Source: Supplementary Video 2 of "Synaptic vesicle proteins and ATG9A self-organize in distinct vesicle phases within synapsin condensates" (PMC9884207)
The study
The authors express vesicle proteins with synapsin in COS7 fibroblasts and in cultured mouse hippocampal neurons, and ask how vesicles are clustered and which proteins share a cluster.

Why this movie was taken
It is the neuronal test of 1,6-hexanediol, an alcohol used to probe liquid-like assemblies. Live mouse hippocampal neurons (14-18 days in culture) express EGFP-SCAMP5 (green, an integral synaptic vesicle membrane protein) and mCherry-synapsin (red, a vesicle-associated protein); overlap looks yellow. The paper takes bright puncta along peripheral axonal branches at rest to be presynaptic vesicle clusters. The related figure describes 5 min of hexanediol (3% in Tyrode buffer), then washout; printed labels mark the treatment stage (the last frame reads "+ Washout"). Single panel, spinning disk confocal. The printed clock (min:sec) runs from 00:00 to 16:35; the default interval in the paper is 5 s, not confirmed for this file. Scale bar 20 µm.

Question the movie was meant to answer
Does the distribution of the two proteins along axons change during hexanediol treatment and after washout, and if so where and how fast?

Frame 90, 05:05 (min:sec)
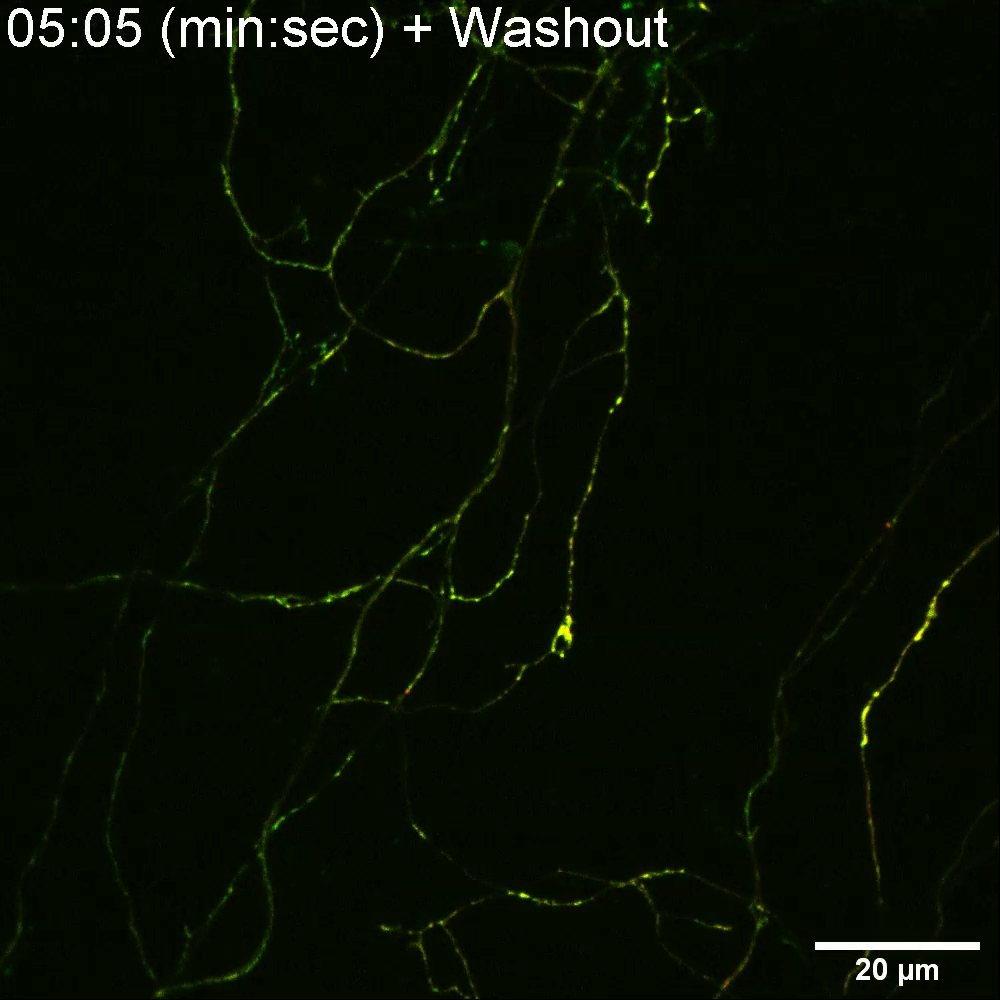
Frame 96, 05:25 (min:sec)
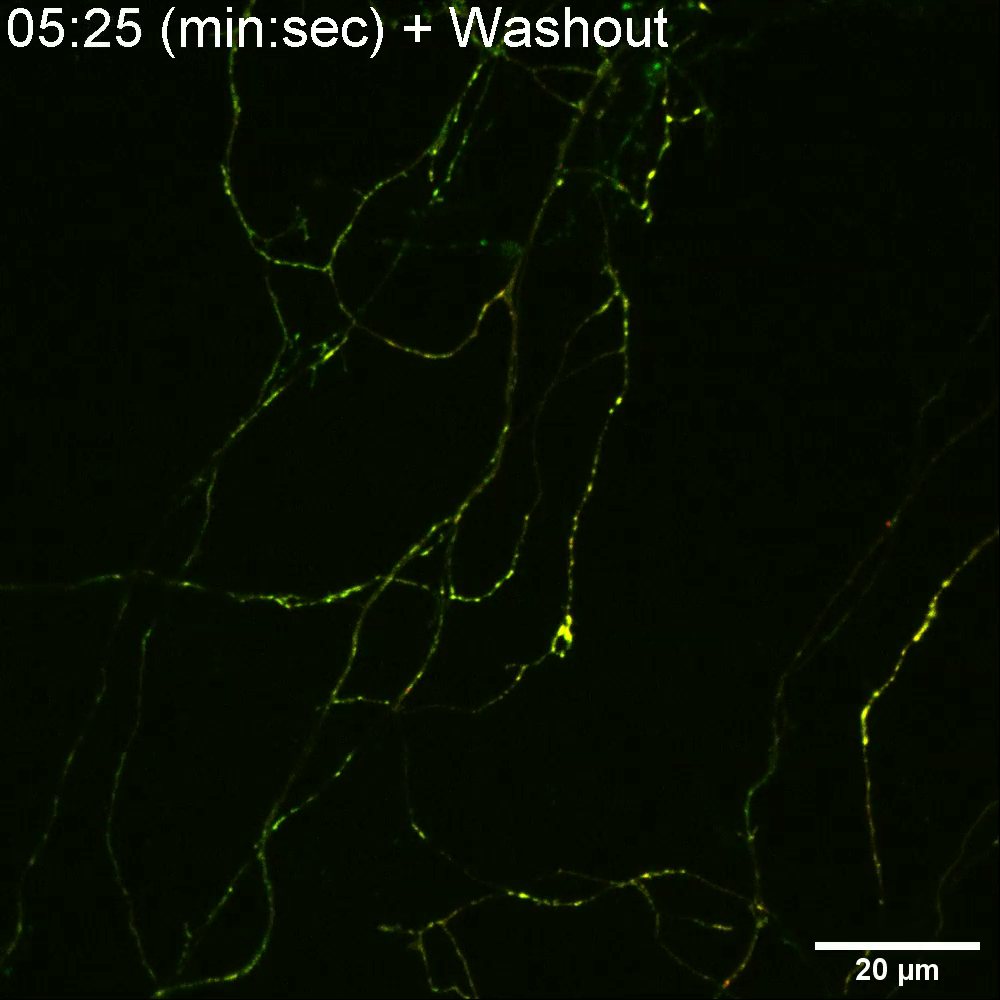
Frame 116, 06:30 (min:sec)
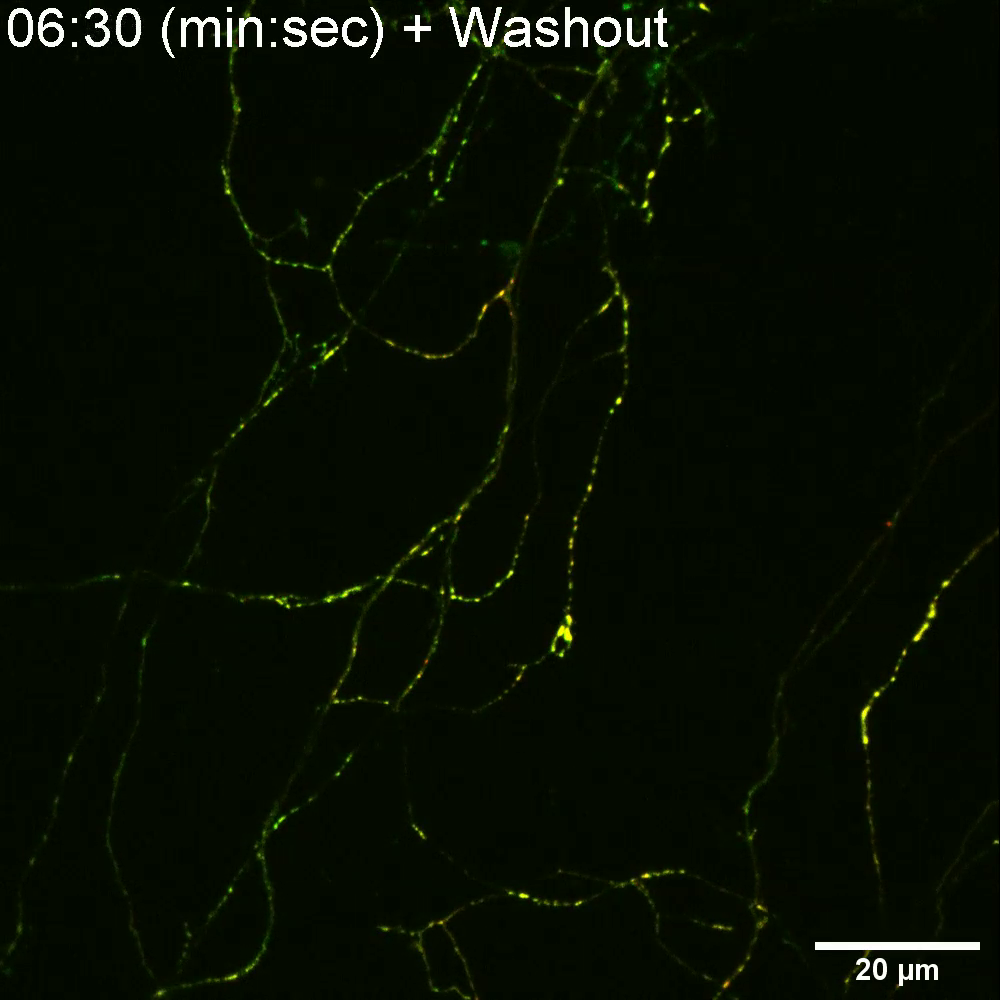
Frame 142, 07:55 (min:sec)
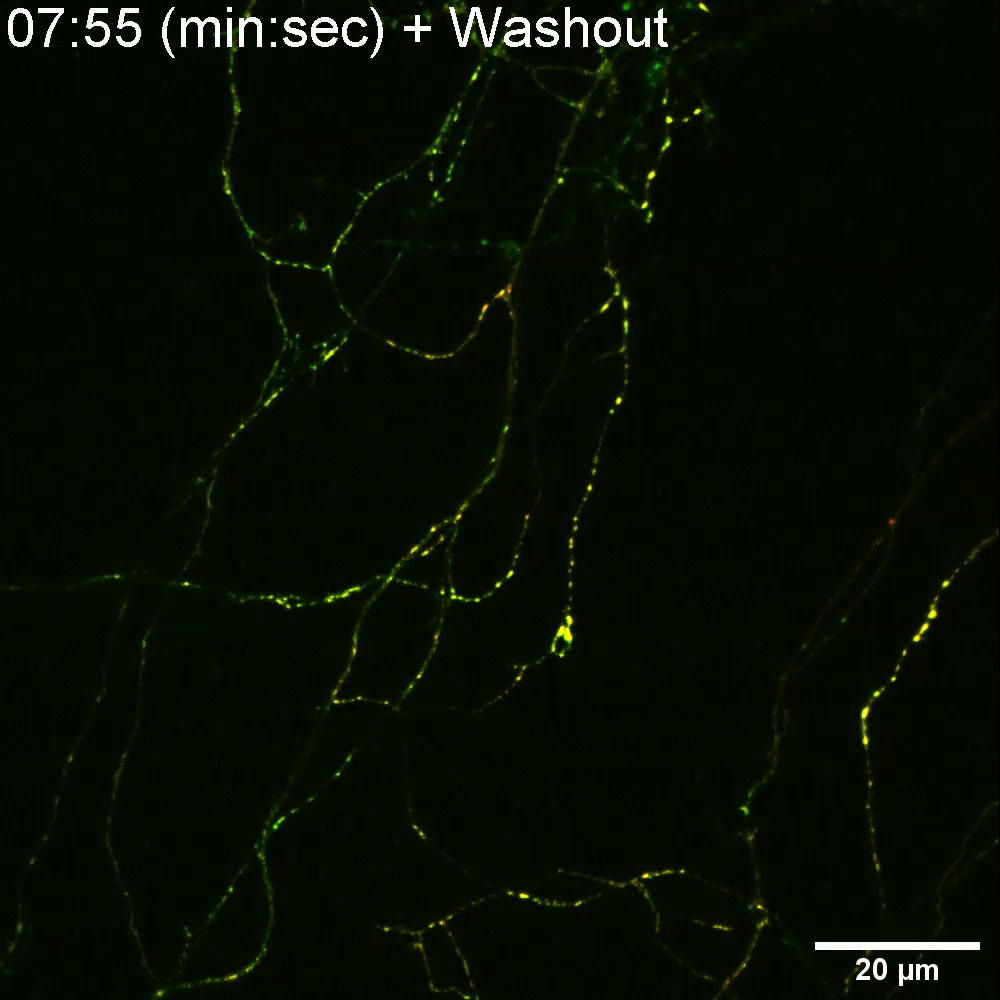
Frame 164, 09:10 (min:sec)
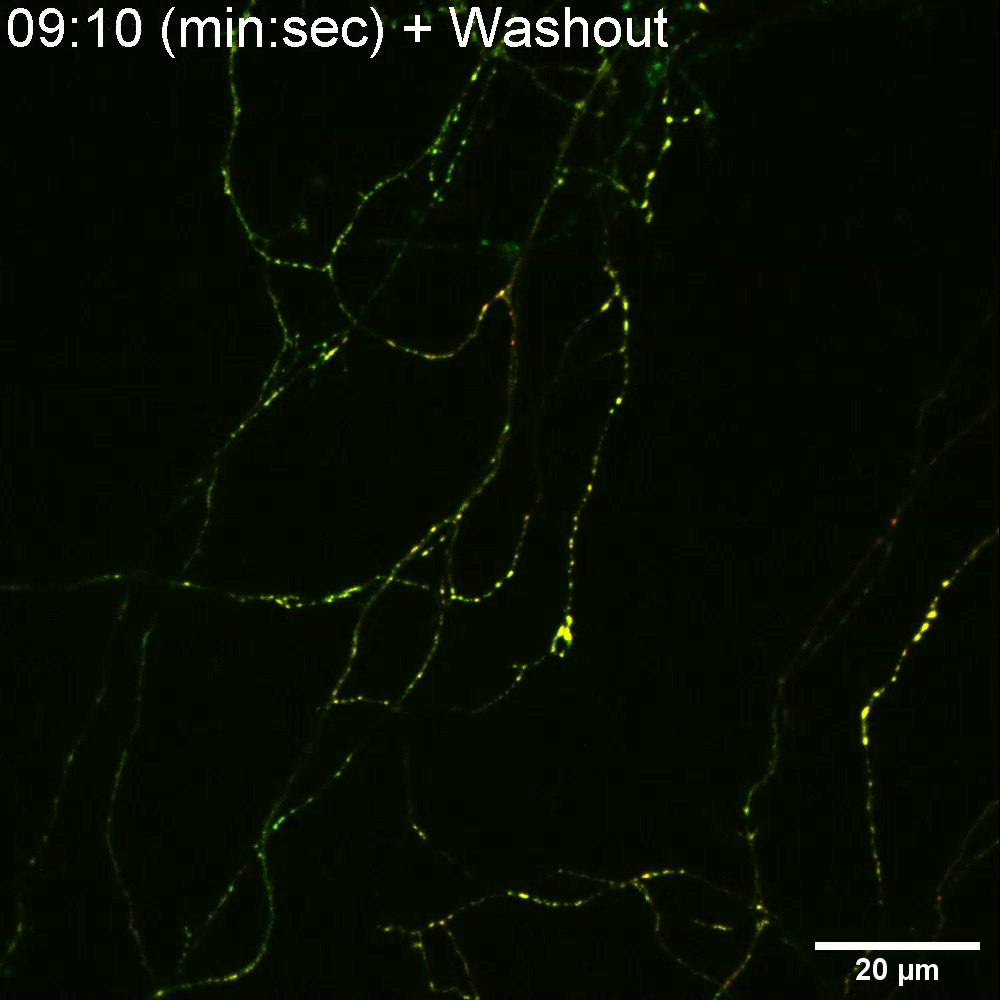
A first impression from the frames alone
Washout rebuilds more, smaller and closely spaced clusters, which then stop coarsening. Seen: resting axons carry fairly sparse, large beads. After washout the same branches carry rows of smaller, closely spaced beads, clearest on the curved axon and the upper right-hand axon. They round up until about 07:55 and then mostly keep their spacing to 16:35 without obvious fusion. Inference: fluid clusters free to exchange vesicles in a narrow tube should merge or ripen into fewer, larger ones. An array that stops early suggests pinning by scaffold or cytoskeleton, arrest by axon width, lack of mobile vesicles, or a bead pattern set by axon shape (pearling). Neighbours as close as about 1.7 µm stay separate, which the simplest liquid picture does not predict.

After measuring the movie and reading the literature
Dissolved vesicle clusters re-form at extra sites
In one filmed field of axons, vesicle clusters dissolved by an alcohol came back after washout at nearly all their old positions plus about a fifth extra, mostly small, new ones, and their number and positions then stayed almost unchanged for ten minutes.

What is not tested comes first. Nothing in these files shows what holds the beads, and the movie ends too early to say they would never merge. The key evidence is one field.

Hexanediol spreads both proteins along the axons; washout brings clusters back within the first images. The first reader said they return as more, smaller, closer beads that then stop changing. That is seen. Over 508 µm of traced axon the green count goes from 132 at rest to 153 at 7:55 and 163 at the end; red from 125 to 155 and 150. Counts rise in 9 of 13 branches, stay equal in 2 and fall in 2. Median spacing drops from 2.6 to 2.1 µm. Against it, strong beads barely increase (green 100 to 106) and heavy blurring removes most of the gain, so the additions are small beads.

They are not simply unmasked: of 25 new sites among 117 late beads in eight cleaner branches, 21 were dim gaps at rest and 2 were saturated. Old sites are refilled in 89 of 90 cases. The paper's sentence about pre-existing sites is right but incomplete.

Number and position then hold: 120 beads at 6:30 become 117 at 16:10, with a median displacement of 0.06 µm. The stricter tracker lost 27 of 136 but saw no joins. A few puncta wander, and the light keeps slowly concentrating, so clustering is not finished at 7:55.

Fibroblast movies narrow the interpretation. In 2 of 2, washout also yields more, smaller droplets, so the extra beads need no axon-specific cause (inference). Droplets there move about 1 µm in both movies, but their number falls clearly in the matched window in only one; in the other it depends on threshold, falling at all thresholds only by 33 min. Tracking settings differed, and proteins differ too. So immobility in axons is a reasonable account of the missing merging, about even odds, and generic slow coarsening is a real rival. Osmotic pearling is less likely but needs a fill to exclude. A second neuronal movie also ends with more beads (60 to 81; strong ones 52 to 58), confounded by potassium.

The paper plots only a rest-to-washout correlation of about 0.7 in neurons. The group's 2021 paper reports fibroblast droplet number and size after washout. Eight searches found no report of extra fixed axonal sites, which is weak evidence. I score this as a new neuronal case of a known regrowth effect.

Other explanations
A. Generic slow coarsening, with nothing special in axons. FOR: COS7 Video 4 flat at two thresholds for 10 min; slow, partial SCAMP5 recovery in COS7 droplets (Fig. 2c); concentration in axons still creeping up. AGAINST: Video 1; movement contrast. About 30%.
B. Axon pearling from osmotic change at washout. FOR: immediate onset, close spacing. AGAINST: COS7 shows the same burst; old sites return; fluorescence between beads falls to near rest. No fill, so not excluded as a helper. 15%.
C. Saturation or detection artefact. FOR: blur and high threshold remove most of the gain. AGAINST: 2 of 25 new beads in saturated samples; gain holds with scaled threshold and in red. 10%.
D. Better focus later: whole-image sharpness is lower at the end than at rest (10.9 to 8.9). 5%.
E. New beads mark old small varicosities: 20 of 43 match residual peaks in hexanediol, 13 by chance; weak support. Spacing is shorter where hexanediol-phase fluorescence is denser (rho -0.38), which may be vesicle amount or width.
F. Overexpression or drug damage to cytoskeleton or enzymes: untested.

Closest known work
NEAREST OPENED: PMC7801664 (passages). COS7 synaptophysin-synapsin droplets, reversible dispersal by 3% 1,6-hexanediol; legend of Fig. 3f: number and size of droplets 1, 5, 10 min after washout; droplets fuse. I read the legend, not the plotted values. Same: regrowth after washout. Left as new here: the axonal version, with old sites reoccupied, extra sites in gaps, and number and position steady for 10 min, in one field.
PMC10209458 (passages): 1 min 3% hexanediol disperses synapsin in neurons, fixed at once; recovery shown after K+, not after hexanediol; no counts of clusters in passages read.
PMC13496291 (passages): RNA disruption disperses synapsin and vesicles; no such washout assay in passages read.
PMC11706780 (passages): axon nanopearls about 200 nm, osmolarity-sensitive; much smaller scale; bears on rival B only.
Abstracts only: PMC10593750, PMC12436662, PMC9758202 (hexanediol and classical FRAP do not prove liquid phase separation).

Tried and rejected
Three absolute thresholds, a scaled threshold and two blurs: gain fails at the strict threshold (green) and mostly under heavy blur. First path tracing picked up spurs and was redone. First tracker lost 27 of 136 beads, not individually explained; end-to-end matching used beside it. COS7 number contrast holds clearly in 1 of 2 movies; COS7 tracks have many losses and a wider link radius. Ripening: no trend. Structural-site test weak. Spacing versus axon width not testable: no fill. Focus and splice artefacts not supported.

